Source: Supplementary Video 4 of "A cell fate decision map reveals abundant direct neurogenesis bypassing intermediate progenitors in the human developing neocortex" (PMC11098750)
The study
The authors film GFP-labelled progenitors in slices of human fetal cortex and of cerebral organoids grown from human iPS cells. They then fix the slices, stain them for SOX2 (radial glia), EOMES (intermediate progenitors, IPs) and NEUN (neurons), and find the filmed cells again to assign each a fate.

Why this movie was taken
It is an example of this live/fixed method applied to a putative IP in an organoid slice. No drug treatment is mentioned. A retrovirus makes infected cells express GFP, shown here in white on black; GFP marks the cell and its processes but does not report fate. Single panel. Frames are maximum projections of spinning-disk stacks (20x objective, 80–100 µm deep, 4–5 µm steps). The printed clock runs from 00:00 to 44:00, most likely hours:minutes, as slices were filmed for about 48 h. Scale bar 20 µm. The exact organoid age is not given for this movie.

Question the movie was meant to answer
How does a putative IP behave over about two days, and can what is filmed be linked to cell identity at the end?

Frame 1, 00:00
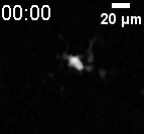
The bright cell is a putative intermediate progenitor in a human cortical organoid, the transit-amplifying stage between radial glia and neurons. In developing cortex, radial glia keep long apical and basal fibres and express SOX2. Many of their daughters detach from the ventricular surface, lose that polarity, switch on EOMES and divide away from it. In rodents, IPs generally divide once to give two neurons, while in primates they can divide several times, which would multiply neuron output [PMC6710321]. Retroviruses of the usual type integrate only when a cell passes through mitosis, so this cell was probably cycling recently or was born from a cell that was. GFP fills its cytoplasm but cannot tell an IP from a young neuron; that needs the final SOX2, EOMES and NEUN stain. The film tests whether the cell divides, and how it and any daughters move and change shape before that readout.

For now the cell appears to be in interphase: its soma is elongated, roughly 16 by 8 µm, rather than rounded for mitosis. It extends short, faint processes, mostly from one end, and no long radial fibre is visible, which fits an IP but also a multipolar newborn neuron. The dimmer neighbours, one with a process of its own, are probably other infected cells, and their kinship to this one is unknown.

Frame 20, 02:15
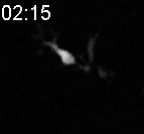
The cell is migrating in a stepwise way: it explores with branches, commits to one, then moves its body into it. By 00:45 it has a forked front, with one arm along its long axis and another to the side. At 01:15 to 01:30 a swelling fills the base of the front while the soma's rear has hardly moved. The body then transfers mostly between 01:30 and 02:00, and by 02:15 a single soma lies about 14 µm ahead of where it began, the side arm has largely gone and a thick, branched leading process remains.

The two-lobed stage was therefore not division, since no rounding or second soma appeared. In migrating neurons, the centrosome enters such a swelling, then dynein on microtubules pulls the nucleus forward, and in some neurons actomyosin squeezes it from behind [PMC7490296]. That probably happens here, although neither centrosome nor nucleus is labelled.

This motility suits an IP or a young neuron. A pre-mitotic jump like that of outer radial glia is less likely without a long fibre; prompt rounding would revive it.

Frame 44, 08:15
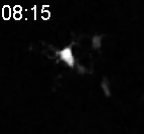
The cell has stopped advancing and gone multipolar, sampling its surroundings in several directions. Over six hours its soma shows almost no net displacement, while the leading process thins and bends by 03:15 and is gone by 05:15, as new branches grow and withdraw on other sides. At 05:15 to 07:15 a thick, swollen process forms on another flank, and one fine branch reaches near a dim neighbour, though a projection cannot show contact. This time the soma does not follow: by 08:15 that process is slender and short branches cluster on the side of the old front.

So the earlier commitment was only temporary, and a swelling does not guarantee a step. Probably microtubules and actin keep building competing processes, with none stabilised enough to pull the nucleus along.

Such pausing is known in both IPs and multipolar newborn neurons, so identity stays open. The absence of rounding for six hours argues against the first step having been a pre-mitotic jump.

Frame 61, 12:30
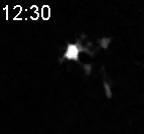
The cell is reversing its polarity: it dismantles the branches on its old front and builds a new set on the opposite flank, toward the dim neighbours. At 09:00 to 09:45 it still sends long, fine branches out of the old front, but these are gone by 10:30, leaving short stubs. From 11:00 a thicker process emerges on the other side, and by 12:30 it is a branched arbor. The soma has barely moved relative to its neighbours, so this is reorientation rather than migration. Probably microtubule and actin growth now favours the new side, perhaps with the centrosome turning toward it, which is not visible here.

The soma has also become more compact from 09:45 on, as expected when no leading process stretches it. An approach to mitosis is possible, but the soma stays angular with processes for almost three hours, much longer than typical mitotic rounding, and no second soma appears. Identity therefore remains open.

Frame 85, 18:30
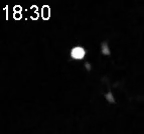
The cell has probably entered mitosis: it has withdrawn nearly all its processes and rounded up, about 16 hours after its forward step. Until 18:15 it keeps exploring, with fine branches turning over, by then mostly on the side of the dim neighbours, and a soma that hardly travels, so the reversal seen at 12:30 did not lead to migration. The soma becomes smoother and more oval from 15:30, but the decisive change is abrupt: at 18:15 the soma is still elongated with a clear arbor, and by 18:30 it is a nearly round body about 17 µm across. The cell therefore dismantles its branches within about 15 minutes. Dim neighbours stay as bright as before, so lost focus or exposure is an unlikely explanation.

In dividing cells, CDK1 and Ect2–RhoA signalling loosen adhesions and tension the actomyosin cortex while osmotic pressure swells the cell, making room for the spindle. That is probably happening here, though chromosomes are unlabelled. Mouse basal progenitors also withdraw their apical process before mitosis [PMC2398773].

Rounding favours a cycling IP over a postmitotic neuron and, without a long fibre, over outer radial glia. Early apoptosis can also round a cell; two daughters would settle it, blebbing or fragmentation would refute it.

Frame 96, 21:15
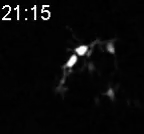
The progenitor has divided, so the rounding at 18:30 was mitosis rather than early apoptosis. It is still a single sphere at 19:00, lengthens to an oval at 19:15 along the line its daughters will occupy, as expected in anaphase, and by 19:30 is two smooth daughters of similar size lying side by side. From rounding to two cells takes about an hour. The parent was therefore cycling and not a postmitotic neuron. With no long fibre before division, it was most likely an IP. In dividing animal cells, the anaphase spindle directs RhoA to build an actomyosin ring that splits the cell, which would have happened between 19:00 and 19:30.

The daughters then repolarise quickly, as falling CDK1 activity probably lets them re-adhere and rebuild microtubules and actin. Already at 19:45 one sends out a process directly away from its sister; by 20:00 it is long with a broad, growth-cone-like tip, while the other spreads a ragged protrusion that becomes branches by 20:45. The long process shortens by 21:15, so this is again exploration, and the somata stay close. Equal size does not establish equal fate: either daughter could be an IP or a neuron.

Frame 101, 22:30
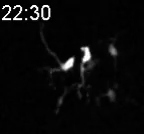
The two daughters are separating, each switching from one leading process to another and beginning to move its body. The upper sister keeps its process toward the dim neighbour until 21:45, but a second branch has been lengthening on another side since 21:30. By 22:00 that branch is thick and the soma bends into it; the old process is gone by 22:15, and by 22:30 most of the cell body has turned the corner, leaving a small trailing knob. This resembles the branch-then-nucleus step of the parent, probably again driven by dynein pulling and rear actomyosin contraction.

The other sister loses its downward process and, between 21:45 and 22:15, grows a slender one several soma lengths long in nearly the opposite direction, plus a side branch. Its body shifts slightly away, widening the gap.

The sisters' processes overlapped just before this switch, so contact repulsion is possible, but a projection cannot prove contact. Such motility suits either IPs or young neurons, so neither fate is settled.

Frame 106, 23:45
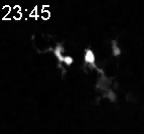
The two daughters are polarising in opposite directions, with one preparing a step and the other changing course. The sister with the slender process thickens it by 23:00, then swells its base by 23:15 while the far end forks and thins. By 23:45 cytoplasm fills a lobe ahead of a smaller, rounder soma that has hardly moved. This is probably the parent's pre-step swelling again, with the nucleus still behind; a second division is unlikely about four hours after the last. As the parent showed, a swelling need not end in a step.

Her sister abandons the branched process she had turned into, which collapses mostly between 22:45 and 23:15. A new one, emerging from 22:45, lengthens toward the lower dim neighbour and ends in a broad, probably growth-cone-like tip. The trailing knob lingers beside the soma and is probably resorbed by 23:45.

The somata are not clearly farther apart, but the leading processes now point away from each other, which is compatible with mutual repulsion or independent exploration. Neither fate is resolved.

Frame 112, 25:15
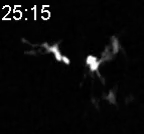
Both daughters are in the middle of a step, with the body following the front only partly. In the sister moving away from the dim neighbours, cytoplasm keeps shifting forward: the front lobe brightens and thickens from 24:45, while the rear lobe has barely advanced and by 25:15 is smaller, elongated and joined by a tight neck. Rear actomyosin may be squeezing contents through that neck, perhaps with the nucleus entering it. Cytokinesis is unlikely, as no mitotic rounding preceded the neck. Her far branches keep remodelling, ending in a fork, and her downward side branch is gone by 24:30.

The other sister's soma stretches into its process by 24:00 and advances about half a body length, but then the guide changes. A side branch sprouts near that process's base at 24:15, the long arm collapses between 24:30 and 25:00, and by 25:15 a broad new process overlaps the upper dim neighbour. A thinner branch still points down, and the soma is two-lobed, possibly swelling at the new base. The cell bodies are now moving apart, but neither fate is resolved.

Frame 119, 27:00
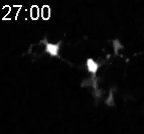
The sister moving away from the dim neighbours completes her step, while the other aborts hers. In the first, the leading process grows to several soma lengths by 26:00, with the rear lobe still behind its neck. By 26:30 that lobe has emptied forward into one compact soma at the front, more than a soma length from where the rear lobe lay. This supports nuclear passage rather than a second division. Her long process then withdraws, and by 26:45 she is multipolar, like her parent after stepping. One thin, beaded branch reaches past her old rear toward her sister, so it is probably growth rather than only a retraction fibre, and weakens simple lasting repulsion.

The other sister swells at the base of a process that becomes smooth and long by 26:45, but it breaks into faint beads by 27:00, probably as its microtubules are lost and its membrane retracts. The swelling merges back into a barely displaced soma as a downward process with broad, veil-like spreads grows. Neither fate is resolved.

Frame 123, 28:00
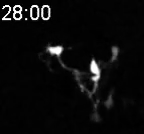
The daughter that had moved away is repolarising back toward her sister, while the sister prepares a step of her own. The first cell's thin branch thickens into a continuous process by 27:30 as the branches on her old front thin out and shrink. This supports growth rather than a retraction fibre, and her soma has barely followed so far. By 27:45 the process forks beside her sister, and a thin, veil-like sheet spans the gap to the sister's downward process. By 28:00 the sheet has resolved into narrow strands, probably as Rac-driven lamellar actin collapsed onto the remaining branches. Their overlap further weakens lasting repulsion, but neither true contact nor which cell made the sheet can be settled in a projection.

The sister's downward process thickens at its base from 27:15, and by 28:00 a bright lobe sits ahead of a tapering soma. This is probably another pre-step swelling; with no rounding beforehand, the notch is unlikely to be cytokinesis. Farther out, the process is ragged and ends in a broad tip. Neither fate is resolved.

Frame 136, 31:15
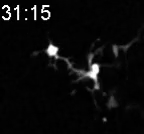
The daughters keep reaching toward each other, but neither moves her body far. The distant daughter maintains her process toward her sister for over three hours while branches on her old front turn over. By 31:15 it is thicker, with side twigs, and overlaps her sister's front lobe. This makes lasting repulsion still less likely, although a projection cannot separate contact from overlap. Her soma shortens into a compact polygon without following the process, so it may be serving to explore rather than to pull the nucleus.

The sister's swelling at 28:00 gave no full step: two lobes persist to about 29:45, then merge into one oval soma by 30:15, mainly because her rear draws in by about 5 µm while her front holds still. At 30:30 she is two-lobed again, with a new stout, bright trunk growing downward that shortens by 31:15. Such cycling argues against cytokinesis. Her earlier downward process, longest around 28:30, thins and beads while still tethering a bright tip at 30:15; by 30:30 the tip is an isolated dot. This is probably microtubule loss with a shed fragment. She meanwhile builds new branches upward and toward her sister.

The upper dim neighbour also extends a long process, so remodelling is not unique to this pair. Fate remains unresolved.

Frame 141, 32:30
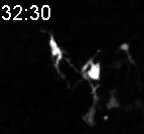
The sister near the dim neighbours redirects her exploring front from the distant daughter to below herself. At 31:30 a veil bridges the two cells' processes. By 31:45 it has become a broad sheet, and by 32:00 a web between branches, continuous with an arched process from the sister. That makes her its likelier source. By 32:30 this process loops around her soma and runs down to a fan-shaped, probably growth-cone-like tip. Local Rac- and Arp2/3-driven actin probably builds such sheets, while microtubules stabilise only some of the branches left behind. Her earlier downward process thins to a beaded thread, and her two lobes merge by 32:15, so that swelling was again reversible.

The distant daughter grows a second process from the same base, while her original one toward the sister thins. By 32:30 her soma is elongated, with a thick base entering the new process, possibly preparing a step.

The upper dim neighbour's body rounds up at its process's bend, apparently a step of its own. The isolated dot persists, favouring a shed fragment. Fate remains unresolved.

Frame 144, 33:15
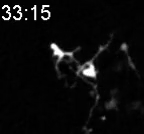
Each daughter is swapping and consolidating guide processes, and the distant one also draws in her rear. Her second process, which I had read as a possible guide for a step, mostly shortens by 32:45, and her older process toward her sister breaks up. A veil-tipped branch appears from the same front base at 32:45; by 33:00 it is a forked process with one arm reaching her sister's looping process, and by 33:15 its base is thicker. Her trailing tip is gone and her soma's rear end is rounded and shifted forward, probably by actomyosin contraction, although a step is not yet complete.

The sister becomes roughly bipolar without moving her soma. Her fan-shaped tip advances and leaves a thin shaft with a small forked end, as expected when microtubules consolidate behind a growth cone. Meanwhile her upper branch lengthens severalfold by 33:00, and her soma's apex tapers toward it. She has two competing directions, so neither migration nor fate is settled.

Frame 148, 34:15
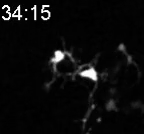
The distant daughter finishes a short step, and her sister reroutes the process below her. In the distant cell, the trailing lobe flows into the front base by 33:45, leaving a compact soma about one soma width ahead of the old rear. This completes the rear retraction noted at 33:15, probably by actomyosin contraction. She keeps long processes, so her rounder shape is not evidence of mitosis. Her arm toward her sister shortens, then regrows to overlap her again by 34:15, while her downward process lengthens to a broad tip.

In the sister, a strand running directly down from the soma appears beside the loop at 33:30 and thickens. By 34:15 the loop's lower half is gone and the direct strand remains, probably because it grew along the old path and was stabilised by microtubules as the loop withdrew. Her competing upper branch collapses from 33:45 to a faint stub, so the bipolar shape was transient. Her soma points into several processes but barely moves. Neither fate is resolved.

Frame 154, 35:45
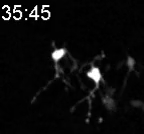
The upper dim neighbour completes a clear step while both daughters reroute their processes almost in place. Its body holds behind a swelling in its leading process until 35:15; by 35:30 one compact soma sits at the swelling's position, with a new downward branch ahead. The slow preparation and quick transfer fit the centrosome-then-nucleus sequence proposed for the daughters, though neither is labelled.

The sister swings her axis away from the distant daughter: her soma's pointed side retracts and she lengthens between an upper and a lower process. Her upper branch reaches a forked, bulb-tipped maximum at 35:15, then collapses within half an hour, and her side branch is lost. Her lower process shortens and ends in a bright bead, but has a new long arm by 35:45, when another faint, broad process spreads from her base over the lower dim neighbour. Local actin growth probably redirects a stabilised shaft.

The distant daughter's downward process stays long until 35:30, then begins to thin, and her arm toward her sister withdraws and regrows. Neither daughter rounds up, and neither fate is resolved.

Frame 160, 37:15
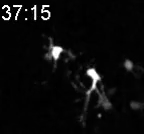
The sister near the dim neighbours commits more of her cell body to her lower process, while the distant daughter loses her long arms and sprays short ones. The sister's pointed side is gone by 36:15 and her soma becomes oval. One lower arm breaks into fragments by 36:30, and the surviving arm fans out at 37:00, then extends further. Its base thickens and brightens as the soma tapers into it, so cytoplasm is probably moving forward ahead of the nucleus. This may prepare a step, but earlier swellings were reversible. A second, parallel process from 36:00 onward overlaps the lower dim neighbour, so she is again trying two directions at once.

The distant daughter's processes form a web with her sister's until about 36:45, then break into faint beads, probably as their microtubules disassemble, leaving no continuous path between the cells at 37:15. Since such paths have been lost and rebuilt before, this gap alone does not show that the pair is separating, and the somata remain about 49 µm apart. Her long downward arm also collapses, while short, ragged branches spread on her far side. Her soma turns but hardly travels. Neither daughter rounds for mitosis, and fate remains unresolved.

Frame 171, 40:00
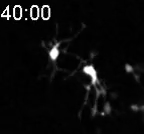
The daughters re-engage through long, exploratory processes while their bodies stay apart. By 37:45 the distant daughter has sent a process from her lower end toward her sister. It forms a nearly continuous path with her sister's side process at 38:15 to 38:30, then thins, and by 40:00 a fainter strand crosses higher up. Contact remains unproven, but such repeated return argues further against lasting repulsion.

The sister's possible step stalls. Her thickened lower base narrows by 38:15 as her soma points sideways and the long arm shortens to a beaded stub. From 39:00 her soma tapers downward again, and by 40:00 it feeds several parallel lower processes. Probably these branches compete for microtubule support, with none yet winning enough to pull the nucleus.

The distant soma becomes compact but keeps a thickening upper process with a long branch, so this is not mitotic rounding. Neither daughter has divided about 20 hours after birth, which does not distinguish a slow-cycling IP from a young neuron.

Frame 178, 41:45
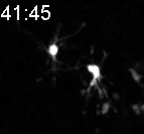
Both daughters keep choosing new directions without completing a step. In the sister, one of the competing lower processes briefly wins, forming a thick trunk by 41:00 to 41:15, but its far part breaks into beads at 41:30 and only short branches remain by 41:45. A side arm toward the dim neighbours appears at 40:30 and is lost even faster. Probably microtubules enter the trunk but are not stabilised long enough to draw the nucleus in, so her soma shortens and shifts only slightly.

The distant daughter's upper process, thickest at 40:15, thins by 41:00 as a new, long process grows away from her sister. The path between the sisters fades, re-forms by 41:15, widens into a veil at 41:30 and thins again, so any contact is brief. Her soma is rounder by 41:45, but persisting processes make mitosis uncertain.

The upper dim neighbour, by contrast, begins moving its body along its process from 41:30. Neither daughter's fate is resolved.

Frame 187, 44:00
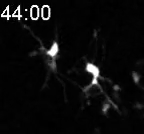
Both daughters end the film still exploring and undivided, about 24.5 hours after their birth. The distant daughter's rounding at 41:45 was not mitosis: her soma elongates by 43:00 and is angular by 44:00, without splitting. Her branch on the upper side facing her sister's flank is lost, while a tangle below her, which reaches toward her sister's flank from 42:15, condenses into a broad trunk with several long branches. From 43:45 one of these lines up with her sister's lower arm, though contact remains unproven.

The sister's upper branch peaks around 43:00, then thins to faint strands. Her web of lower twigs resolves into two main arms by 44:00, with a bright swelling at their fork, joined to the soma by a neck. Microtubules probably stabilise these arms, possibly preparing a step, but her earlier swellings often reversed. A dim neighbour, by contrast, apparently jumps about 20 µm between 42:30 and 42:45 to lie beside her lower branches, so cells in this tissue can still travel fast.

The film thus shows a motile progenitor dividing once. A quiescent or slow-cycling IP and a young neuron remain possible for each daughter, so SOX2, EOMES and NEUN staining must decide.

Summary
In developing cortex, intermediate progenitors detach from the ventricular surface and divide to multiply neuron output. Here a short-processed, probably intermediate progenitor took one step of about 14 µm by 02:15. It then stayed nearly in place, growing and withdrawing branches on several sides until 18:15. It lost almost all of them and rounded within the next 15 minutes, was still one sphere at 19:00, lengthened at 19:15 and was two similar-sized daughters by 19:30. By 19:45 they were already rebuilding processes.

Each daughter then moved by choosing among competing branches, with cytoplasm swelling into one and the body sometimes following, as by 26:30 and 34:15 in the distant daughter. Actin probably builds the branches, microtubules stabilise a few, and dynein with rear actomyosin moves the nucleus; none of these is labelled. The daughters separated from about 22 µm apart at 22:30 to 46 µm at 26:30, then stayed roughly 40 to 54 µm apart while repeatedly reaching back toward each other. Both were undivided at 44:00, about 24.5 hours after birth.

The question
The movie answers this partly. It clearly shows the behaviour: a multipolar, motile cell that pauses for hours, rounds (18:30), divides once (19:00 to 19:30) and gives two motile, multipolar daughters that do not divide again by 44:00. Division rules out a postmitotic neuron as the parent, and the absence of a long radial fibre favours an intermediate progenitor, though its markers were never seen before division.

The link to identity is only made possible. Both cells stay individually traceable to the last frame, so they could be found again after fixation, but no SOX2, EOMES or NEUN stain appears here. Each daughter ends only about 25 to 30 µm from its birthplace, whereas a migrating neuron filmed in an organoid for the same study covers about 100 µm in 9 hours. The daughters were therefore not in sustained directional migration, but neither this, their shape nor 24.5 undivided hours separates a slow-cycling progenitor from a young neuron.

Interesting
First, swellings ahead of the soma often reversed or gave only a few micrometres (28:00 to 30:15) and only sometimes became steps (23:15 to 26:30). Commitment may come late, when the nucleus enters. I am confident of the reversals but not the mechanism; labelling the centrosome, microtubules and nucleus, then perturbing dynein or myosin II, would test it.

Second, the sisters' processes kept overlapping after the cells had separated (28:00, 31:30, 34:15, 41:15). They may sense or signal to each other, perhaps through Notch, as intermediate progenitors in mouse dentate gyrus extend dynamic, Dll1-bearing filopodia that touch neighbouring progenitors [PMC7159924], or simply explore a shared space. Overlap is certain, contact is not. Two-colour, higher-resolution imaging, a Notch reporter and comparison with equally spaced unrelated pairs would help.

Third, the parent dismantled its arbor between 18:15 and 18:30, within about an hour before the split, and the first long process, at 19:45, pointed directly away from the sister, roughly along the line joining the two. The division axis may set first polarity. One division makes this tentative; measure many, with spindles labelled and reoriented.

